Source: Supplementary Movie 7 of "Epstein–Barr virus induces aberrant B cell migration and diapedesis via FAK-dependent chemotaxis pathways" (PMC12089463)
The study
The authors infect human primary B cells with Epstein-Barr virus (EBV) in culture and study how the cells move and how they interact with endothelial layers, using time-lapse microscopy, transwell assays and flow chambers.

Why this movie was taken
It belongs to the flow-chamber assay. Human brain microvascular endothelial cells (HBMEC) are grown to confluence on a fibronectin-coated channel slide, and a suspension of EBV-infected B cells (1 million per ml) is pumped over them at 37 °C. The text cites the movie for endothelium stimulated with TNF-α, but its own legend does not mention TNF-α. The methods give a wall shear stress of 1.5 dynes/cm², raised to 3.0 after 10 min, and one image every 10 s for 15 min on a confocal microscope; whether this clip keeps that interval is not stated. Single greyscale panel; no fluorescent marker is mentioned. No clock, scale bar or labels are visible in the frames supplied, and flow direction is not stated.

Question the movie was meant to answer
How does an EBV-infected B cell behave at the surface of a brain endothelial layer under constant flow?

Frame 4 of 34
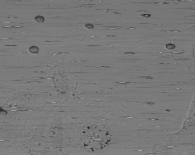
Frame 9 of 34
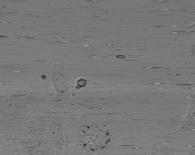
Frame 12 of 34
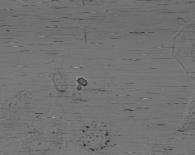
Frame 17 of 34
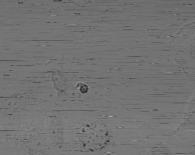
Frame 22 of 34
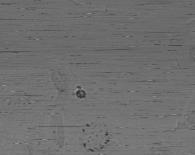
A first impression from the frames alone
The bound B cell appears to reverse direction, with its knob moving round to trail each leg. Seen: after the large first step (frames 5-6), the body drifts steadily back by about 0.4 of a diameter up to about frame 11, with the knob on the side it is leaving. Around frames 13-19 the knob swings round the body to the opposite side, and the body then travels the other way to the end. My notes called the first leg 'settling', but a knob trailing both legs also fits two bouts of migration separated by a polarity reversal. Established: lymphocytes crawling on ICAM-1 can move upstream, and a loosely attached uropod can be turned by flow like a wind vane. Inference: if the first step followed the flow, the short first leg was upstream and the long second leg downstream. A reversal or drop in flow near frame 13 would give another reading, as would elastic recoil of the cell after capture followed by dragging. The first leg is short, so confidence is moderate.

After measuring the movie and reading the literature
Bound B cell U-turns around its slow tail
In the one cell that could be followed, an EBV-infected B cell stuck to a brain-vessel cell layer drifted a short way, swung round its slow-moving tail knob, and then travelled the opposite way with the knob behind; why it turned is not tested.

Everything here rests on one cell in one movie. The tests that would settle the cause (logged flow, a second flow movie, a uropod marker, integrin blockade) cannot be run on these data.

The reversal itself is real. After correction with the fixed granule ring (drift under 1 px; noise about 0.3 px), the body moves up 4.8 px over frames 6-11, pauses, moves down 10.8 px over frames 13-19, and then descends at 1.8 px per frame to the end.

The first reader's picture of the knob needs correcting. From frame 9 to 22 the knob stays within about 3.5 px while the body passes from above it, round its right side, to below, covering 12.6 px. The bearing changes smoothly by about 150 degrees, and from frame 23 the knob follows about 7 px behind. So the cell turns as a unit on an adherent rear; it does not swap front and rear. The knob is not perfectly still: it moves about 3 px in leg 1 and 3.5 px in frames 12-15, partly returning. A share of leg 1 is therefore whole-cell movement, and recoil or spreading after capture remains possible. Calling the knob a uropod is inference; the paper describes uropods in these cells.

Passing cells show no row-to-row sideways shift, whereas simulated horizontal flow does, so flow lies along the cell's axis of movement. Tall, slower-looking passing cells fall from 28 of 65 to 0 of 33. Faster flow would do this, and so would loss of near-wall cells. Against a neat trigger, the change is centred on frames 8-9, several frames before the turn. Methods give 0.6 dyn/cm2 for 2 min and then 1.5, about 12 frames at 10 s, but the clip's timing is unstated and the match is only approximate. Simulation favours downward flow on an assumed scan direction; if so, the cell went upstream, then downstream.

If the cell is 10 um and the interval 10 s, leg 2 is about 10-12 um/min with the knob always behind: crawling, not rolling, in this cell.

Rear-attached downstream movement is known in T cells. In mouse marginal zone B cells more shear favours upstream movement, which speaks against a shear-triggered downstream switch. The source paper plots adhesion counts only (Fig. 5b; Supplementary Fig. 8c,d). What is left as new is one EBV-infected B cell pivoting round a trailing knob on brain endothelium: a new case of a known kind.

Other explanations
1. Front-rear polarity reversal between two migratory bouts (about 15%). For: opposite legs, each with the knob behind; the knob shifts about 3 px along leg 1. Against: the same knob is followed continuously through the turn and stays the rear.
2. Wind vane: flow turns a loose uropod about an anchored body (about 5%). Against: the knob moves far less than the body.
3. Leg 1 is recoil or spreading after capture, only leg 2 is migration (about 40%; compatible with a pivot). For: short, decelerating. Not excluded.
4. Flow reversal near frame 13 (about 10%). For: the body would lie downstream of its knob in both legs. Against: Methods describe only upward steps. Streak height does not give the sign, so not excluded.
5. Spontaneous turn, with slow near-wall cells running out (about 35%). For: tall objects thin out over frames 9-11 and do not stop at once; the turn lags by 4-5 frames.
6. Drift or focus artefact (under 3%). Drift under 1 px; granule contrast shows no step, though the cell's own halo changes near frames 12-13.

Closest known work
NEAREST: PMC10651737 (passages opened), review. Front-attached cells with detached uropods go upstream; rear-attached, front-detached cells go downstream. Same: rear attachment with movement away from it. Differs: mainly T cells on defined ligands; flow direction is known there and only inferred here.
PMC8058417 (passages opened): LFA-1-front and VLA-4-rear adhesion in human effector T cells; same mechanism class, untested here.
PMC5741619 (passages opened): mouse marginal zone B cells go up flow on ICAM-1, and adhere or go down on VCAM-1; upstream bias at 3 dyn/cm2 but not 1. More shear there meant more upstream motion, against the shear-triggered downstream turn.
PMC6527389 (passages opened): T cells on HUVEC go upstream first, then become random.
LEFT AS NEW: one EBV-infected B cell pivoting round a trailing knob on HBMEC. One search for EBV or lymphoblastoid cells under flow returned nothing relevant.

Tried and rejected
Horizontal flow: rejected, zero row offset against 1-5 px in simulation. Stage drift: rejected. Abrupt focus change: no step in granule contrast. Sharp flow step at frame 12: not upheld, best split after frame 8-9. Fully fixed knob: not upheld, about 3 px movements. Mirror-inverted shading as flow sense: too coarse. Stretched objects in frames 10 and 12: too few and faint. Knob in frame 6: not reliably found; the first annulus search also missed frames 7-10 and 14-15. Frames 5-6 as flow direction: cell identity uncertain.

